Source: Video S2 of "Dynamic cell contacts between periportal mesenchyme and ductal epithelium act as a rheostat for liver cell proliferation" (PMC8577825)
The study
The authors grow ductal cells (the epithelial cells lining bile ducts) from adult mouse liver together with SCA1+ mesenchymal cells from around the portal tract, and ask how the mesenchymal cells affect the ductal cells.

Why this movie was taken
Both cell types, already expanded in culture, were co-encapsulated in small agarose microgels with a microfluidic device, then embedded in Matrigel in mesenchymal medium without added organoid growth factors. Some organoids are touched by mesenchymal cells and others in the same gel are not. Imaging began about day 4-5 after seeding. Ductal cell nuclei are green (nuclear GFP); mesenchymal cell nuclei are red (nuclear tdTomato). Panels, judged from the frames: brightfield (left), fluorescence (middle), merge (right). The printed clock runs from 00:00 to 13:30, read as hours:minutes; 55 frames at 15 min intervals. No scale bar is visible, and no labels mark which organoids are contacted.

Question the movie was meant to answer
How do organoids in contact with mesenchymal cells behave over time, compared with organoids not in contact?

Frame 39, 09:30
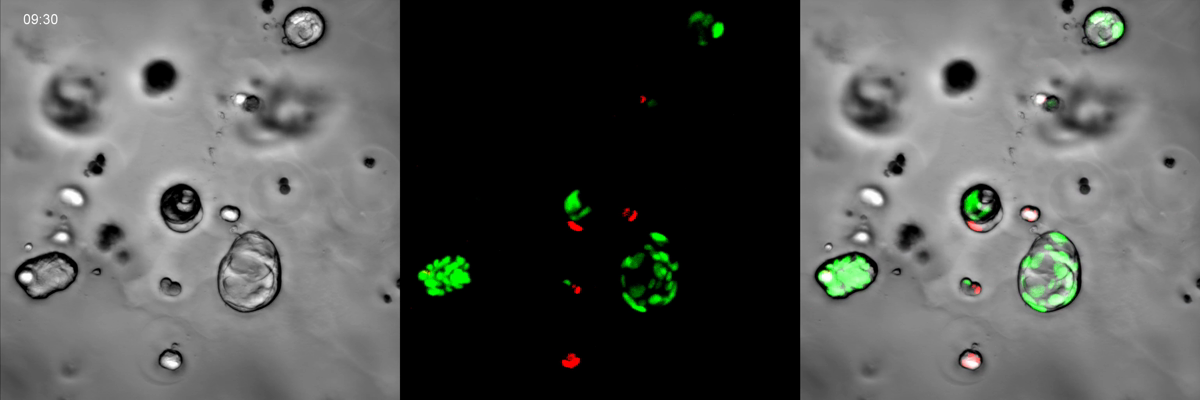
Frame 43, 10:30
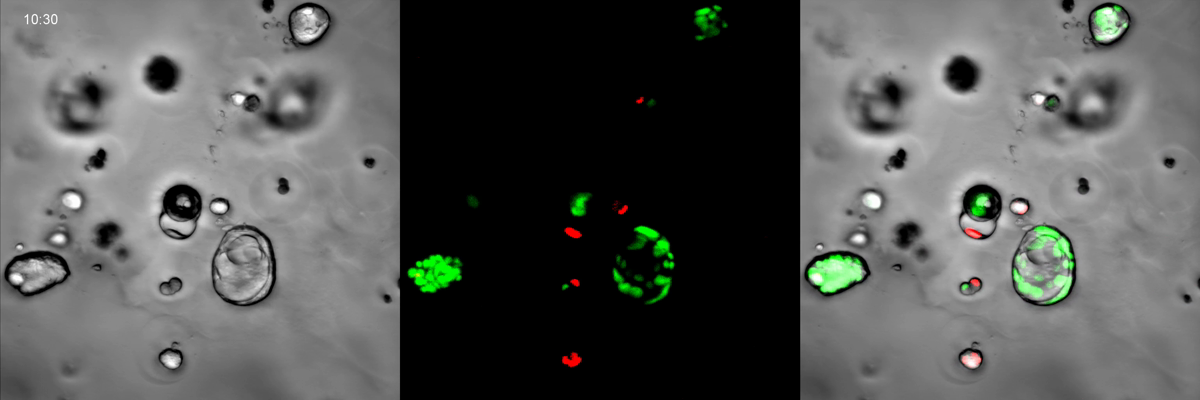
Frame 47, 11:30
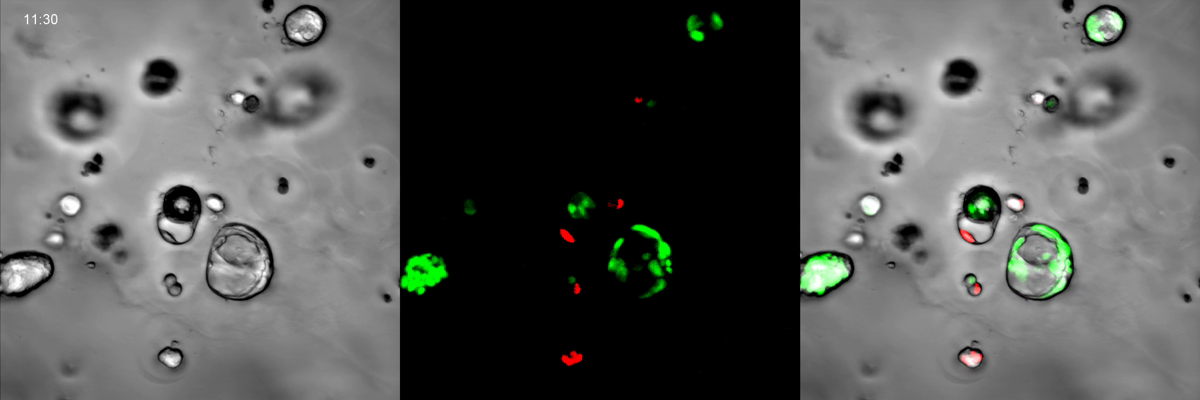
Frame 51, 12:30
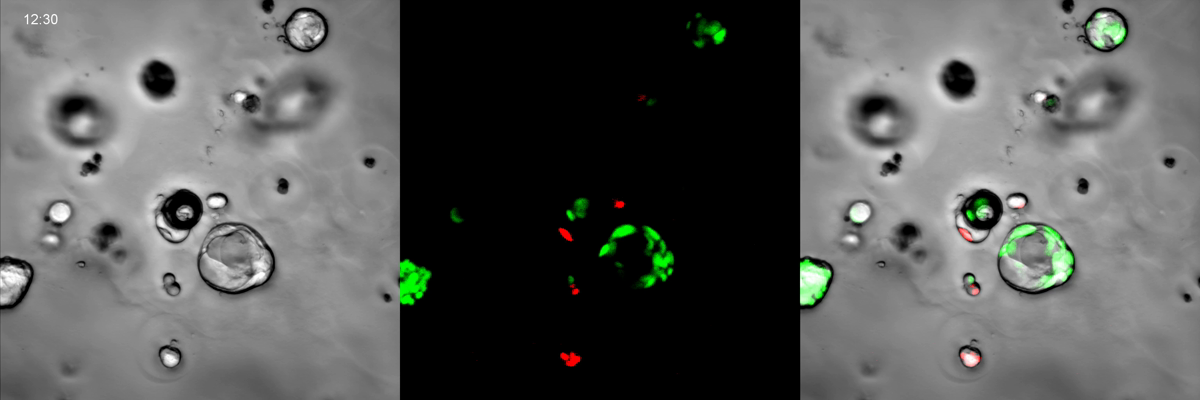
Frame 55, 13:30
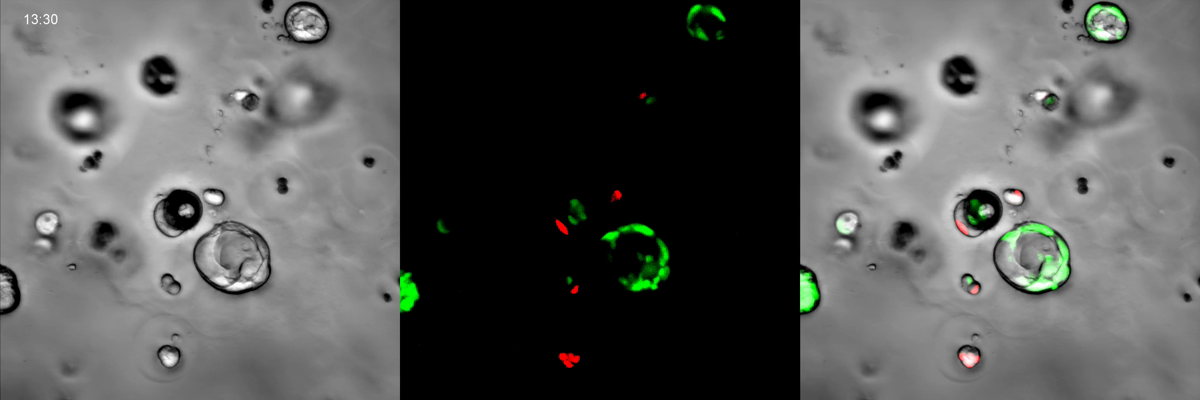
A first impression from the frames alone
The clear shell around the dead-looking body may be built by the mesenchymal cell. Seen: from 09:15 a thin-walled clear compartment opens. No GFP nucleus is visible in it. The only visible nucleus on its far wall is tdTomato-positive, and it stays curved along that wall to the end while the dark body later encroaches on the space. My notes report the same arrangement in another movie of this paper. Inference: the mesenchymal cell may have spread as a thin cap around the remnant, so that the compartment is a mesenchyme-bounded space, a detached basement-membrane sleeve, or a space left by a shrinking ductal body. A swollen ductal bleb with an attached mesenchymal cell is the main alternative.

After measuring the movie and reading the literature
Mesenchymal nucleus sits in clear lobe's wall
After a mini-duct touched by a support cell collapses, a clear thin-walled bubble swells from its side, and the only nucleus seen in the bubble's wall belongs to the support cell, so that cell may help form the wall.

The decisive test is missing: the movie labels nuclei, not membranes, so who built the wall cannot be shown here.

What is seen is clear. A ductal organoid touched by one mesenchymal cell collapses near 04:00 into a compact dark body. Five hours later a thin-walled clear lobe opens on the side where the mesenchymal nucleus lies. The whole outline grows 33% in one hour while the dark body loses about 15%, so the lobe swells outward and is not merely space left by a shrinking body. It peaks at frame 47 and is then partly covered by the dark body; rotation may contribute.

The red nucleus lies inside the outline in 18 of 18 frames and coincides with a lens bulging inward under a smooth outer contour. A two-cell ductal cyst in Video S3 shows nuclei of wall-forming cells in the same arrangement, around a space of similar size, although its tracing is rough. A pale crescent beside the red nucleus soon after collapse suggests an earlier cap.

Video S4 gives a partial repeat. A clear sphere persists with a red nucleus on its wall in 8 of 8 well-fitted frames, and the gap to the main green mass widens from 0 to 35 pixels. Here the shell looks exposed by ductal withdrawal, not inflated. Some green signal and other red nuclei overlap it, mostly toward the organoid.

Three results go against a simple story. Only 2 of 5 GFP-nucleus-free bulges examined carry a red wall nucleus; two bulges of this same organoid before collapse, and a second dome in Video S4, carry none. Thin clear walls therefore arise without a visible mesenchymal nucleus. One of three contacted structures, the left cluster, forms no lobe, though it does not collapse either. The display is clipped, so dim ductal nuclei could be missed.

I put a mesenchymal cell forming or lining much of the wall at about 45%, a ductal bleb with a flush mesenchymal cell at 28%, a matrix sleeve at 17%, and blistering or rotation at the rest. An isolated red cell and a red cluster do not blister.

The source paper prints this lobe in Fig 5E and reports mesenchymal wrapping, but the passages read call the event only collapse. Other papers opened did not describe such a lobe in the passages read. This is a lead from two organoids. Membrane labels with laminin staining would decide the wall, and dextran would test sealing.

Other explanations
1. Swollen ductal bleb or regrown ductal lumen with a mesenchymal cell flush in or on it: about 28%.
For: this organoid made 2 nucleus-free bulges before collapse; few ductal nuclei over a large wall; clipped GFP.
Against: lens inside a smooth outer contour with no second layer resolved; one budding lobe on the non-contacted organoid carries GFP nuclei (f34-38).

2. Acellular basement-membrane or matrix sleeve with the cell attached to its inner face: about 17% in main, higher in mmc8.
For: in mmc8 the envelope stays while ductal cells withdraw, and the upper dome has no nucleus.
Against in main: one-hour outward expansion, which a passive sleeve does not explain.

3. One mesenchymal cell blistering, nucleus pushed aside: about 7%.
For: signet-ring look.
Against: nucleus keeps its size for over 4 h. One isolated red cell and one red cluster checked at 6 times do not blister (0 of 2, though the cluster crop is partly cut off).

4. A hidden lobe rotated into view: about 3% as the whole story. The swing of 84 to 139 deg allows some rotation, especially for the late apparent shrinkage; no z-data to test it.

A space left only by a shrinking body is disfavoured because the total outline grew.

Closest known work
Nearest: PMC8577825 (source, opened in passages). Same: this organoid, its collapse, and mesenchymal cells wrapping ductal cells. Left as new: a clear lobe that opens after collapse with only a mesenchymal nucleus visible in its wall.
PMC10251150 (same group's protocol, opened in passages): collapse expected at high mesenchyme ratio; no lobe in the passages.
PMC12350178 (periportal assembloids, opened in passages): portal fibroblasts plus ductal cells; no such compartment in the passages.
PMC10805323 (fibroblast-contacted mammary organoids, opened in passages): contractile fibroblasts loop around and fold epithelium; branching, no stromal-walled cavity.
PMC12893922: search hit only, not opened.
Nine searches showed no title or opening describing a fibroblast-walled lobe on a collapsed organoid; they match titles and abstracts only, so this is weak evidence of absence.

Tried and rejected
Automatic mask lost the bright lobe; replaced by radial tracing.
Red tracking before f18 failed because the search window excluded the nucleus; nothing concluded.
Circle fit in mmc8 at f22 and f24 locked onto the wrong structure; those 2 of 10 frames are excluded.
No GFP as proof of a non-ductal wall: rejected, since 2 pre-collapse bulges also show none.
Shrinking body as sole origin: rejected on total area.
Calling the mmc8 sphere GFP-free: withdrawn after a check.
The mmc7 outline is rough in some frames (f46-53 nuclear pixels reach 0 px depth; traced area falls from 1552 to 1025 px at f56-70 although the cyst looks stable), so it supports the geometry, not exact depths.
Red outlines on the non-contacted organoid, f28-55, follow saturated green nuclei: bleed or compression.

